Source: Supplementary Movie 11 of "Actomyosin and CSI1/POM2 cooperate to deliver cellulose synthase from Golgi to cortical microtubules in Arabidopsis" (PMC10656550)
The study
The authors use live imaging of Arabidopsis seedlings, with mutants and inhibitors, to study how cellulose synthase, the enzyme complex that makes cellulose at the plasma membrane, leaves the Golgi, and what the cytoskeleton and the protein CSI1/POM2 do in this. CSI1/POM2 was already known to bind both cellulose synthase and microtubules.

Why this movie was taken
It is part of the test of CSI1/POM2, in plants carrying both markers and with no drug treatment stated. GFP-STL2 (green) labels the Golgi, seen as rings, and also some small compartments that contain cellulose synthase. mCherry-CSI1/POM2 (magenta, 'mch-CSI1') reports CSI1/POM2; overlap looks white. Microtubules and actin are not labelled. The cells are epidermal cells at the base of 4-day-old dark-grown hypocotyls, where growth has stopped. Single panel; arrows mark Golgi bodies and arrowheads mark the sites being followed, with yellow and white for two separate examples. Frames run from 0 to 65 s, about 5 s apart. Scale bar 3 µm.

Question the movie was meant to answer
How do the GFP-STL2 signal at the marked Golgi bodies and the CSI1/POM2 signal change over time, and where and when, if at all, do the two coincide?

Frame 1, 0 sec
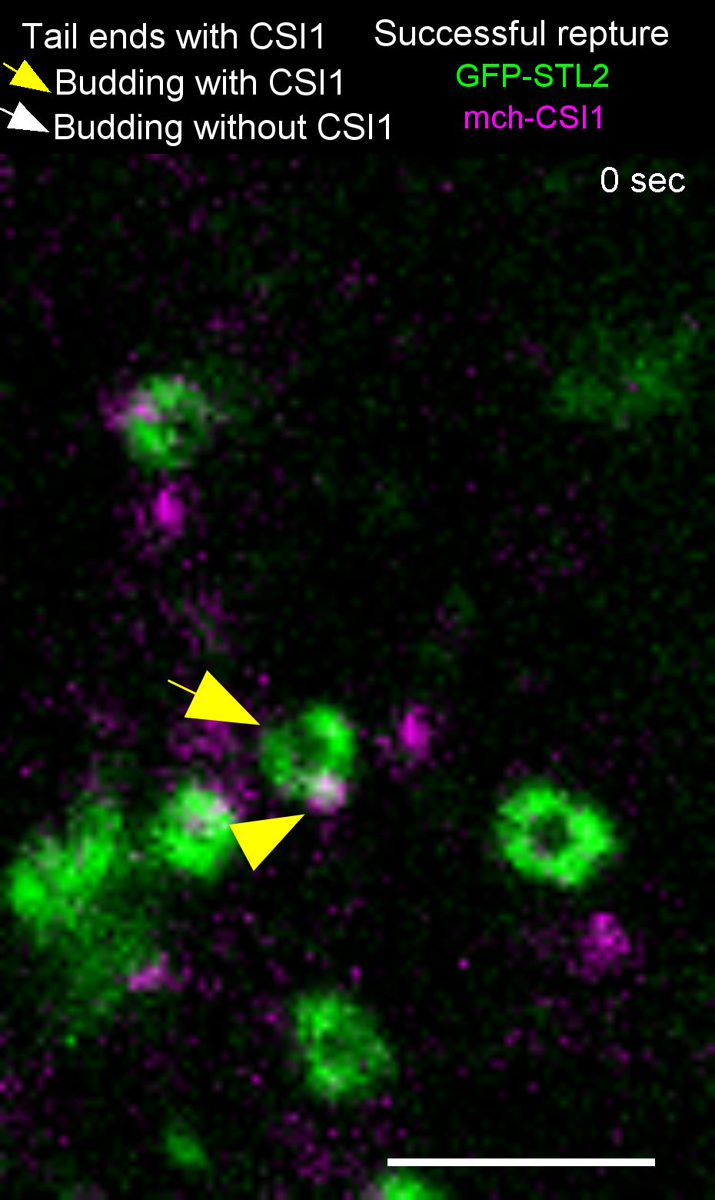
Each Golgi body in these epidermal cells is a separate stack of cisternae, and GFP-STL2 shows it as a ring about 1 µm wide, probably seen face-on with the marker concentrated toward the rims. STL2 is known from other work to interact with cellulose synthase and support its assembly in the Golgi. Complexes then travel to the plasma membrane directly or through small compartments that can associate with cortical microtubules, where CSI1/POM2 links cellulose synthase to the microtubule. Golgi bodies themselves are carried mainly by actin and myosin. The experiment asks whether CSI1/POM2 also acts earlier, marking or holding the place where cellulose synthase-containing membrane leaves the Golgi.

At the start, the marked Golgi body is an intact but uneven ring, and a compact CSI1/POM2 patch sits on its rim, overlapping STL2 on its inner side and extending slightly beyond it. No tail or separated STL2 compartment is evident there yet. CSI1/POM2 also forms spots with little or no STL2, and some Golgi bodies, such as the bright ring nearby, carry no obvious patch, so the association is selective or transient. One frame cannot separate attachment from chance overlap below the resolution limit; if they are attached, the patch should stay with the STL2 membrane as the Golgi moves.

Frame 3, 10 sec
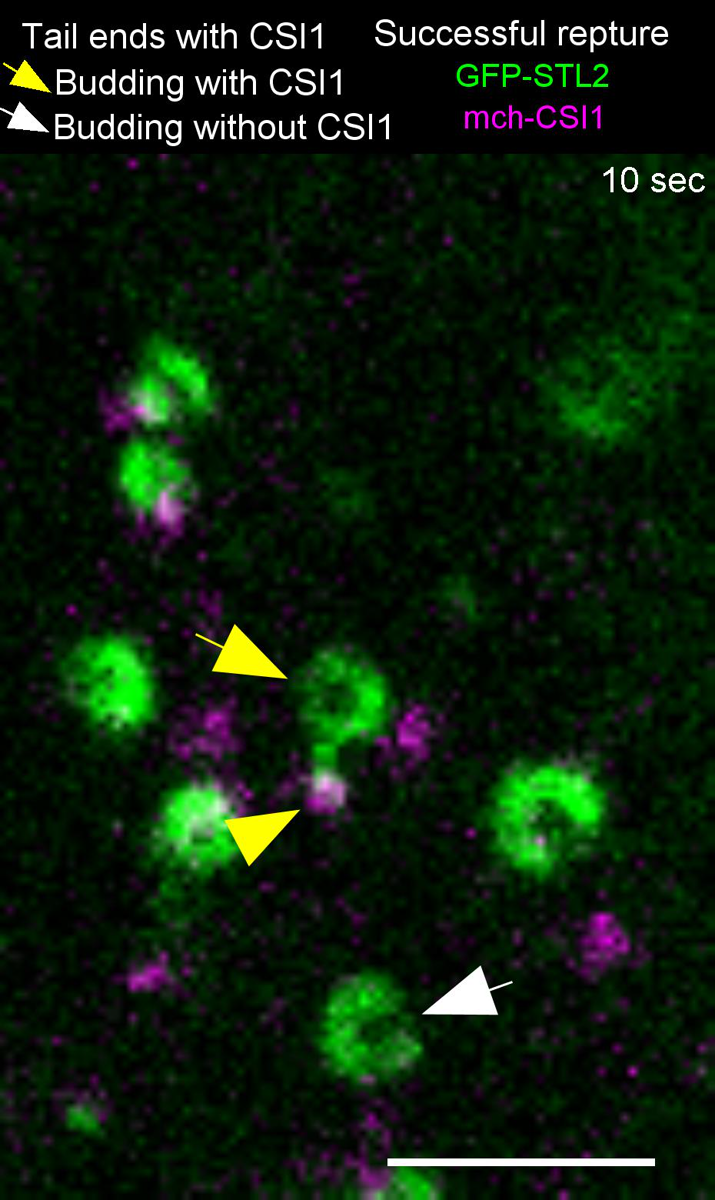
The marked Golgi body is moving away from its CSI1/POM2 patch and drawing out a tail of STL2 membrane. The ring travels roughly 0.7 µm while the tip of its STL2 membrane stays at the patch. They still touch at 5 s, but by 10 s a narrow STL2 neck joins the rim to the patch, where STL2 and CSI1/POM2 still coincide. Membrane held back at one point of a moving Golgi favours a tether over chance overlap. Actin–myosin probably pulls the Golgi while CSI1/POM2, perhaps on a microtubule, holds the tip at the cortex. The neck is unbroken, so nothing has been released yet.

The stillness of the CSI1/POM2 spots is weaker evidence than it looks: this patch and most other spots keep the same fine grain from frame to frame while STL2 changes, as if the signal had been averaged or held across time. The held STL2 tip is the firmer sign of anchoring. A Golgi body has moved onto a free CSI1/POM2 spot near the upper ring; CSI1/POM2 may occupy a site before a Golgi arrives, but such a display cannot prove that order. The newly marked lower Golgi has an open-sided ring with no clear CSI1/POM2 patch, and no separate bud yet.

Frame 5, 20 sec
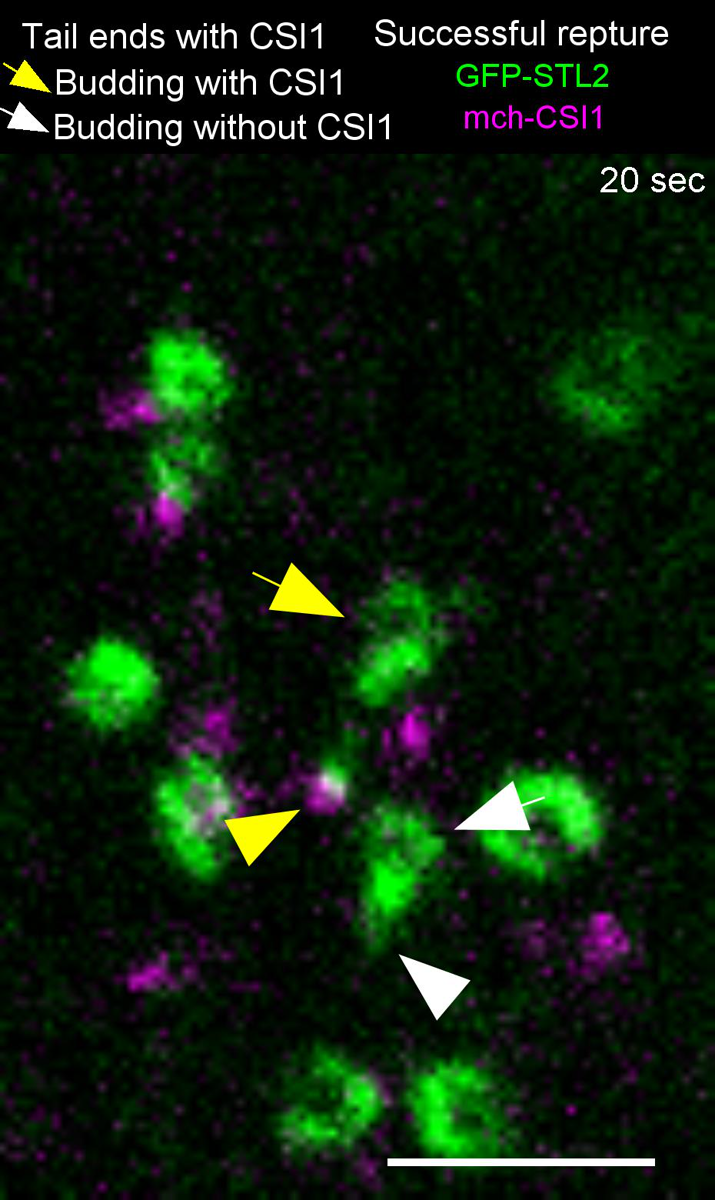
The tail of the first Golgi body has thinned almost to breaking, while most of its STL2 membrane near the tip stays at the CSI1/POM2 patch. The Golgi body moved on by roughly 0.8 µm, so the neck first lengthened and thinned into a beaded strand at 15 s. By 20 s a bright STL2 tip with a faint stub overlaps CSI1/POM2, and near the Golgi the strand dims to just above background. This supports the tether reading: a held tip and a moving Golgi would put the neck under tension. A thread too thin to resolve probably still connects them, so I would not call this released.

The second Golgi body accelerated from about 0.13 to 0.25 µm/s, and its ring became a teardrop with an STL2 tail trailing behind. Its tip has no clear CSI1/POM2, so a tail can apparently start without a detectable patch, held by something else or simply drawn out by rapid transport. It is still attached.

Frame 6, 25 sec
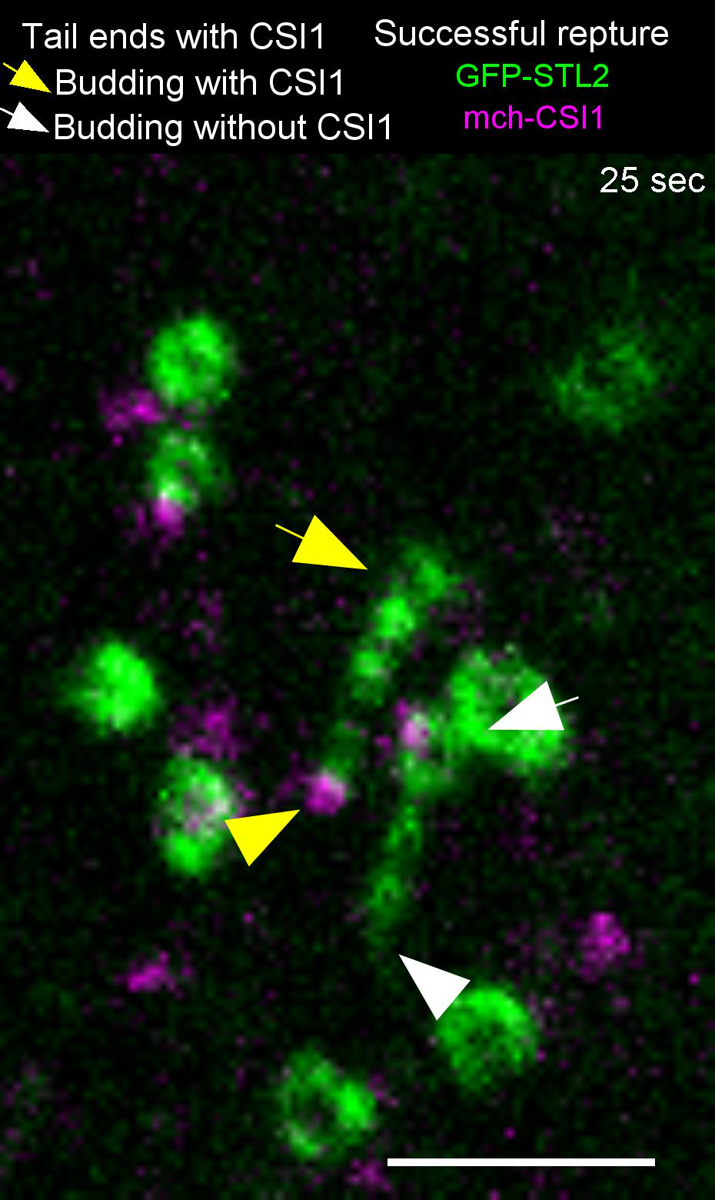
The two Golgi bodies are now under different strain. The first Golgi has stretched into a beaded row about 2 µm long: its leading part advanced while its trailing end hardly moved, as expected if the rear is still restrained, though tilting edge-on could contribute. Faint STL2 signal continues between it and the CSI1/POM2 patch, so a thin thread probably still joins them. STL2 still overlaps the patch, but more weakly, perhaps because membrane is being drawn out of the tip.

The second Golgi has moved fast, roughly 0.3 µm/s, and now lies against or over a neighbouring Golgi, so its outline is uncertain. Its tail has lengthened to 2 µm or more while the tip stayed put without detectable CSI1/POM2. Something therefore holds that tip, which weakens rapid transport alone as the explanation. Near the Golgi, the tail bends beside a CSI1/POM2 spot that now overlaps STL2: perhaps a second contact, perhaps chance crossing.

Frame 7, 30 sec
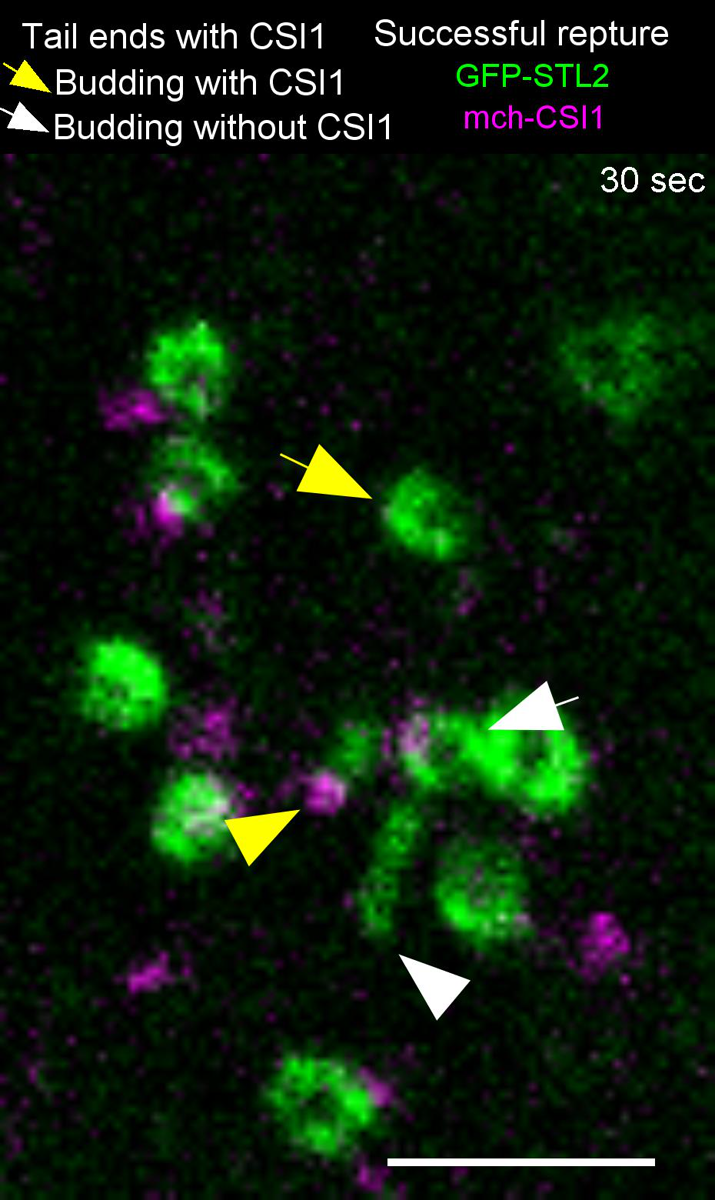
The first Golgi body has now apparently broken free, leaving STL2 membrane beside the CSI1/POM2 patch. Its beaded row has become a compact ring, with a gap of nearly 2 µm in which STL2 falls to background. Rounding up as it moves away fits the loss of a restraining pull, though a turn back to face-on could contribute. The likely rupture falls between 25 and 30 s. The remnant is still a stretched piece, about 1 µm long and half a micrometre wide, that reaches the patch at one end with only weak overlap; CSI1/POM2 probably holds that end.

The second Golgi has stopped its fast run and remains pressed against its neighbour. Its tail tip has hardly moved and still lacks detectable CSI1/POM2, but the tail is dimmer and narrow where it meets the ring, perhaps close to breaking. The nearby CSI1/POM2 spot now overlaps the ring's edge, so contact with the Golgi body itself is possible, but crowding makes this uncertain.

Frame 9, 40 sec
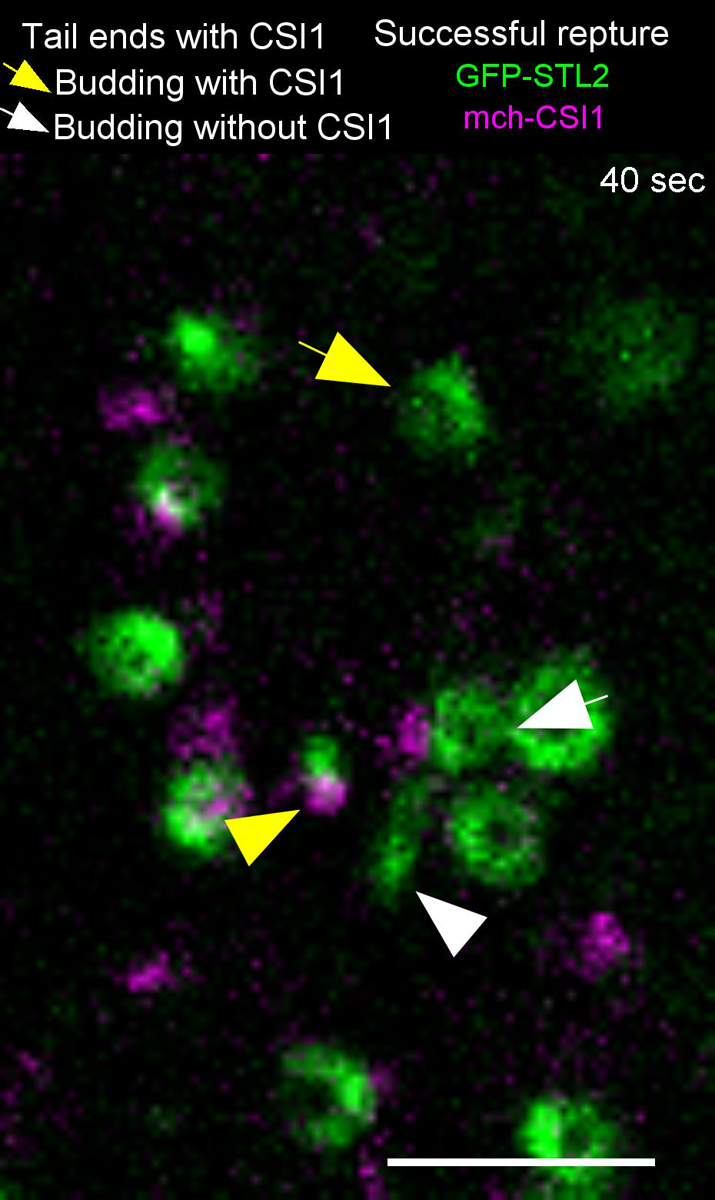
The remnant from the first Golgi body now behaves as a released compartment held at CSI1/POM2. By 35 s its centre had swung about 0.3 µm across to lie just beside the patch, still with a faint trailing end, and by 40 s it is a more compact STL2 body overlapping CSI1/POM2 at its near edge. This probably reflects relaxation of a stretched tail pivoting on its held end once its far end was free. Its parent has moved a further 1.2 µm or so, leaving a clear gap of over 3 µm, so the break is now convincing.

The second tail held its tip until 35 s, then pulled in by about 0.5 µm, still without detectable CSI1/POM2. Its anchor has probably slipped or let go. Faint STL2 signal still runs from the tail toward the ring, though blur from a crowded neighbour could add to it. The nearby CSI1/POM2 spot now abuts the second Golgi's rim with little overlap; contact there is neither shown nor excluded.

Another Golgi body keeps CSI1/POM2 on its rim but barely moves and forms no tail, consistent with tails needing both hold and pull.

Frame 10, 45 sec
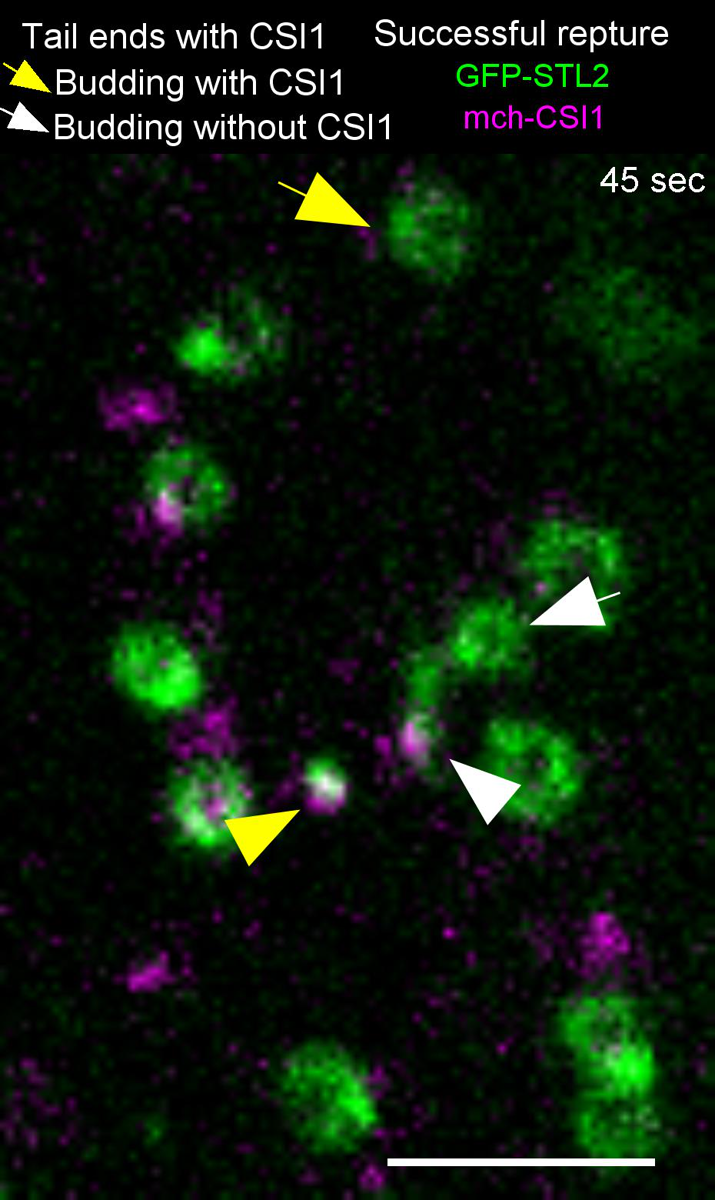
The second Golgi body's tail now ends at CSI1/POM2. The Golgi moved on by about 1 µm, the old holding site is empty of STL2, and a tail about 1 µm long, joined to the ring by a faint but visible neck, reaches the CSI1/POM2 spot, with STL2 and CSI1/POM2 overlapping there. So the anchor without detectable CSI1/POM2 let go without leaving a compartment. Two routes fit. The tail may have been dragged along, its tip travelling roughly 1.6 µm until the spot caught it. Or the old tail may have retracted into the Golgi within these 5 s, and a new one been drawn out from the rim, which lay against this spot at 40 s, much as the first tail began. The sampling is too coarse to choose.

At the first site, the released compartment has condensed into a round body about half a micrometre wide, now largely coincident with CSI1/POM2, while its parent ran a further 2 µm away. This suggests a tether that outlasts the pull.

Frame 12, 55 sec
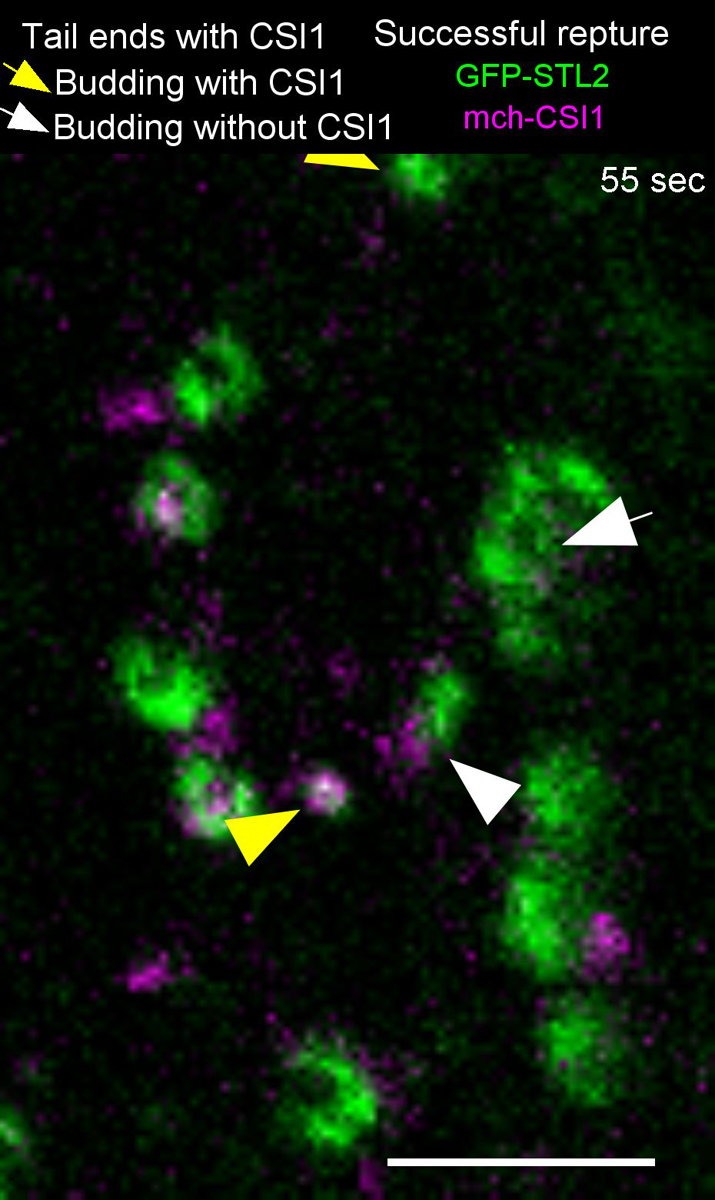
The second Golgi body's tail has held at the CSI1/POM2 spot, stretched and apparently broken, leaving STL2 membrane there. By 50 s the Golgi had moved on by nearly 1 µm and its tail had lengthened to almost 2 µm, while the tip stayed beside the spot. By 55 s a gap of about 1 µm separates the Golgi from an elongated remnant roughly 0.9 µm long. The tip did not slide past, which favours a hold at this spot over chance crossing. Tail formation first began here without detectable CSI1/POM2, but rupture came only after STL2 membrane met it, so CSI1/POM2 may matter more for holding membrane against the Golgi's pull than for starting a tail. The remnant abuts the spot more than overlaps it, and the spot itself looks dimmer and patchier than at 45 s. A thread too thin to see could persist.

The first released compartment remains at its CSI1/POM2 site even as its parent leaves the field, so its position does not need a continuing pull.

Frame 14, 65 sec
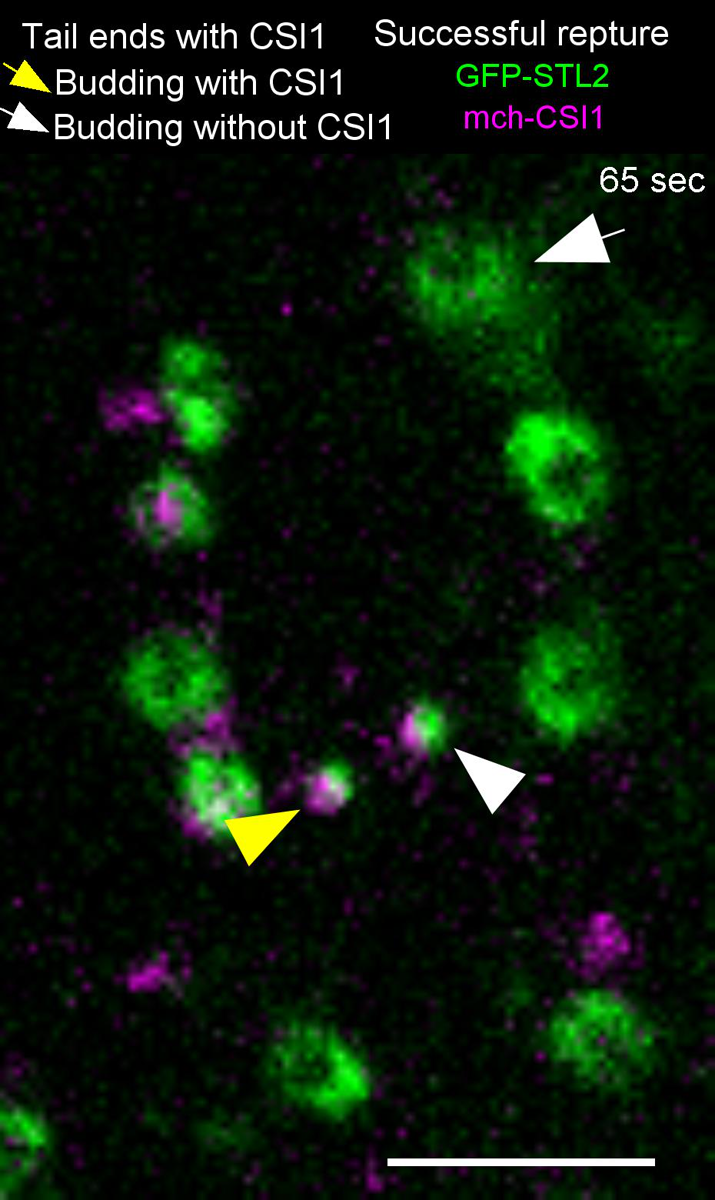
The second remnant now behaves as a released compartment, confirming the break that was provisional at 55 s. At 60 s its elongated STL2 membrane had shortened and drawn onto the CSI1/POM2 spot, with strong overlap, and by 65 s it is a roundish body about half a micrometre wide. Its parent Golgi body, though hard to separate from its neighbours in the crowd, ran on to about 5 µm away with no visible bridge. The shortening resembles the first site and is probably relaxation of stretched membrane around its held end.

Both compartments remain at their CSI1/POM2 sites at 65 s. STL2 shifted by no more than 0.2 µm, in a similar direction at both, from near-complete overlap at 60 s; a small shared drift could explain this, and I would not call it separation. The second CSI1/POM2 spot again looks just as it did at the start, down to its grain, so its final strength is not a reliable measure.

Another Golgi body has left a neighbouring CSI1/POM2 spot without leaving visible STL2 membrane there, so proximity alone may not be enough. Together, the two examples suggest that CSI1/POM2 can hold membrane from the start of a tail or make contact later, and then keep the released compartment. Two selected examples cannot show that it is required.

